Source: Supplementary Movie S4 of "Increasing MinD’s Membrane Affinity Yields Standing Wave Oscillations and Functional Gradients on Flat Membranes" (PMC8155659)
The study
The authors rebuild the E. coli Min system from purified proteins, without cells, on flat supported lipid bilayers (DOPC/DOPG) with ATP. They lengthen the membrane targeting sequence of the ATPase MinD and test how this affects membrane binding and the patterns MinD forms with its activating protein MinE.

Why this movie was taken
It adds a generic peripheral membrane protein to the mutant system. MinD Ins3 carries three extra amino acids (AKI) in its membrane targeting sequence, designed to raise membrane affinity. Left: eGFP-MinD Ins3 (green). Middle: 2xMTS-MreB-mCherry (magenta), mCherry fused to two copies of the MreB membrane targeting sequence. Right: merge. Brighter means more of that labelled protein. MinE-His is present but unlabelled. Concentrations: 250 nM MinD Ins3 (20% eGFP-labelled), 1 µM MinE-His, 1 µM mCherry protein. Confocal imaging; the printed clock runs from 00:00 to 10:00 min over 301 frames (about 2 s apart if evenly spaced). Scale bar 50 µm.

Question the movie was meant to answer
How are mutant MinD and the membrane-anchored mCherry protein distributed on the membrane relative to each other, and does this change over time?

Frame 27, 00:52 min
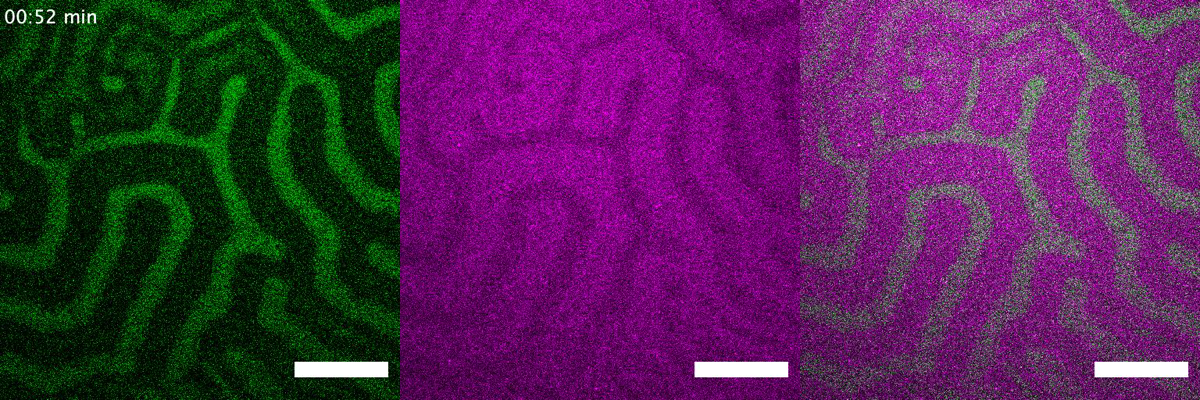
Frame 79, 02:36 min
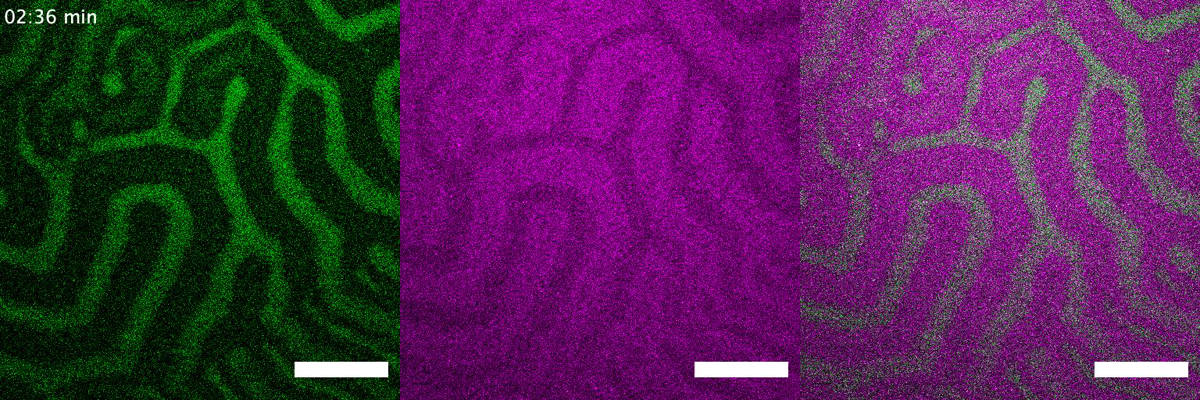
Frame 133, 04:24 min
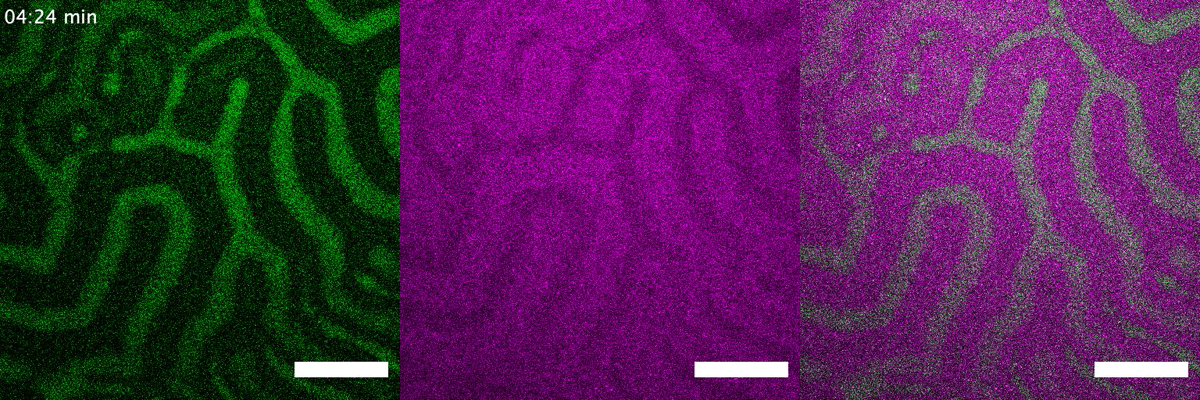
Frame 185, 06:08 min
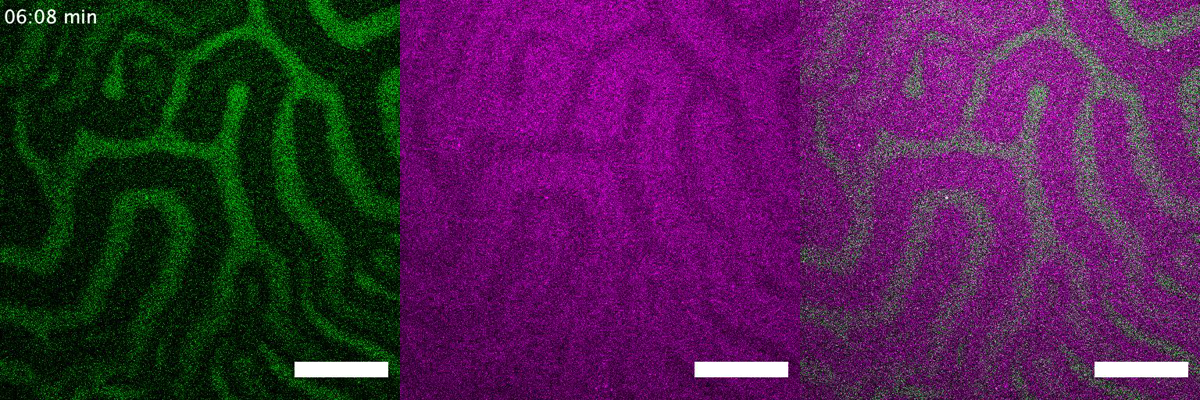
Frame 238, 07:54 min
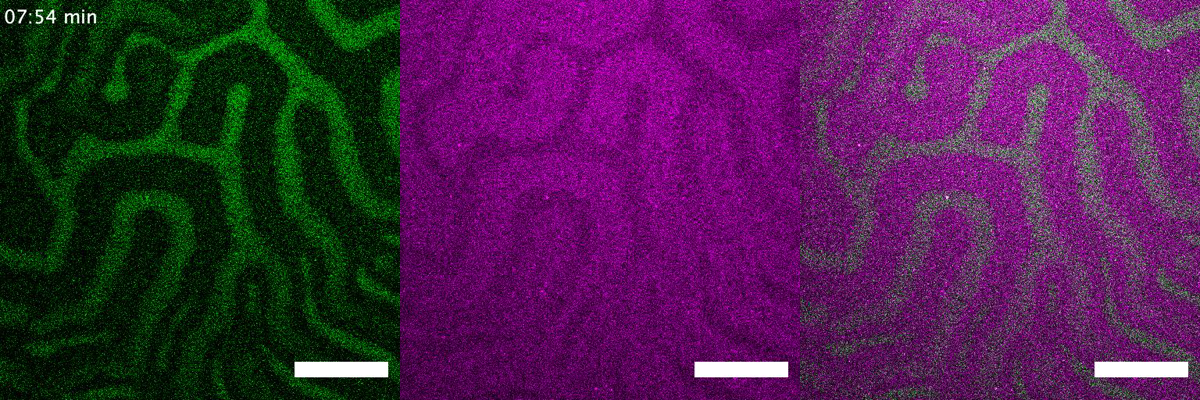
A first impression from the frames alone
The phase lag across the field may grow with time. When the upper-left curl is breaking up, the lower right is nearly clean at 00:52. It still shows old and new stripes side by side at 02:36 and 04:24, and these reach the lower centre at 06:08. At 07:54 the curl is still joined and mixed stripes are already present below. The curl's own phase differs slightly between these frames, so this is suggestive only. If real, patches run at slightly different periods and the phase gradient is steepening. Weakly coupled patches would then eventually need to slip a cycle or break bands. The notes give one fixed lag of about 30 s.

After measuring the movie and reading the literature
Left side of Min bands pulls ahead
In one movie of Min protein bands that swap places about every 54 seconds, different parts of the membrane keep slightly different time: the upper left pulls ahead of the lower right by about 4 s and then stops gaining, but it keeps gaining on the upper right, where its lead doubles from about 8 to 16 s in nine minutes.

Two tests come first because they went against a tidy account. If the field were settling to one rhythm, local periods should converge everywhere. They do not: their spread goes from 0.35 to 0.52 s over 23 tiles, shrinking only if three poorly coherent tiles are dropped. If faster regions set the pace, lead should follow local period; that correlation is weak (rho 0.31, P=0.15). So neither locking nor a pacemaker is claimed. Replication also fails: 0 of 3 other movies show a clear repeat.

What is seen is this. MinD Ins3 bands swap with the gaps between them every half period, and the field oscillates at 53.5 s. A local clock that ignores which band set a pixel belongs to reveals a smooth gradient, top first, bottom about 20 s later.

For the reader's pair, upper-left curl to lower right, the lag grows from 18.8 to 22.8 s in about five minutes and then stays level. His frames overstate it: the curl was caught about 2 s earlier in its cycle in the later frames, so some 4 of 6 s is real. The method returns zero on synthetic movies with constant lag, even with drifting bands, and recovers imposed growth. Fixed specks rule out stage drift.

Other regions behave differently. Of 11 overlapping pairs, 9 grow in the first half in both channels, but only 4 keep growing, all involving the top right; one shrinks late. The largest effect is along the top: the left corner's lead over the right doubles from 8.0 to 16.4 s, growing in both halves and in both channels. So the reader was right that patches run at slightly different periods and that lag grows, and wrong if that means a uniform, steady steepening.

His predicted consequence is only partly met. No antinode tested at the left edge gained or lost a cycle. At the lower left, kymograph spots fuse into slanted streaks from about 200 s, a local change from standing to travelling bands, with phase defects at 244-304 s. Whether growing lag causes this is untested, as is whatever makes periods differ.

The source paper shows this field in Fig. 5a with one short kymograph and mentions switching between standing and travelling waves; I found no phase or period measurement in the text and figures examined. Phase gradients, defects and mode switching are known in wild-type Min patterns. What remains is a modest new instance in one field.

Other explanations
1. Reader's strong version: fixed different periods, steepening everywhere, ending in lost cycles. For: top-left to top-right lag grows in both halves. Against: curl to lower right levels off, 2 of 11 pairs never grow significantly, and no antinode tested at the left edge gained or lost a cycle (net change 0.14 or less). A half-cycle jump at (200,380) px coincides with near-zero amplitude, as when a node passes. About 0.1.
2. Approach to one shared frequency with a faster pacemaker region. For: curl and lower-right periods converge, 53.22/54.07 then 53.40/53.45 s. Against: top row keeps diverging; period spread does not shrink consistently, and lead versus period is weak (rho 0.31, P=0.15 in 23 tiles; 0.44, P=0.056 in 20; 0.37, P=0.03 in 34). Top right leads lower right by 13 s without being faster in the first half. About 0.1 field-wide.
3. Sampling effect only: explains about 2 of 6 s. Under 0.05.
4. Stage or band drift: specks fixed, drift control zero. Under 0.05.
5. Local switch from standing to travelling bands: seen at lower left; kymograph spots at x=45-60 fuse into slanted streaks from about 200 s, coherence 0.81 to 0.56, half-cycle defects at 244-304 s. May account for late lower-left lag, not for the top row.

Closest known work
Nearest: PMC8175580 (opened by passages). Reconstituted wild-type Min in flat chambers shows gradients of oscillation phase seen as 'phase waves', phase defects, and coexisting, interchanging standing and travelling waves. Same: phase gradients, defects, mode switching. What is left: measured lags and local periods that change during the movie across a striped standing wave of a MinD mutant.
PMC9177070 (opened by passages): standing versus travelling Min waves in droplets; no lag across space found there.
PMC7314552 (opened by passages): faster regions act as pacemakers in frog egg extract; my tile test does not establish this here.
PMC4740389 (listing only, not opened): gut pacemaker network with a frequency gradient.
PMC8155659: source paper, opened.

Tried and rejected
Withdrawn: 'the field settles to one shared rhythm'. It rested on one pair; tiles and extra pairs went against it. Unsquared phase per pixel jumps where bands pass. First vertical-gradient measure had the wrong sign and was replaced. A steep late strip at x<60, y about 200 px is at the image edge with low coherence, so its gradient is not trusted. Fourier propagation direction at lower left disagreed between two boxes. A common wobble of about 1 s in all regions cancels in differences and is unexplained. mCherry phase at (200,380) px is noise. The block bootstrap reflects spatial sampling in one movie, not variation between experiments.

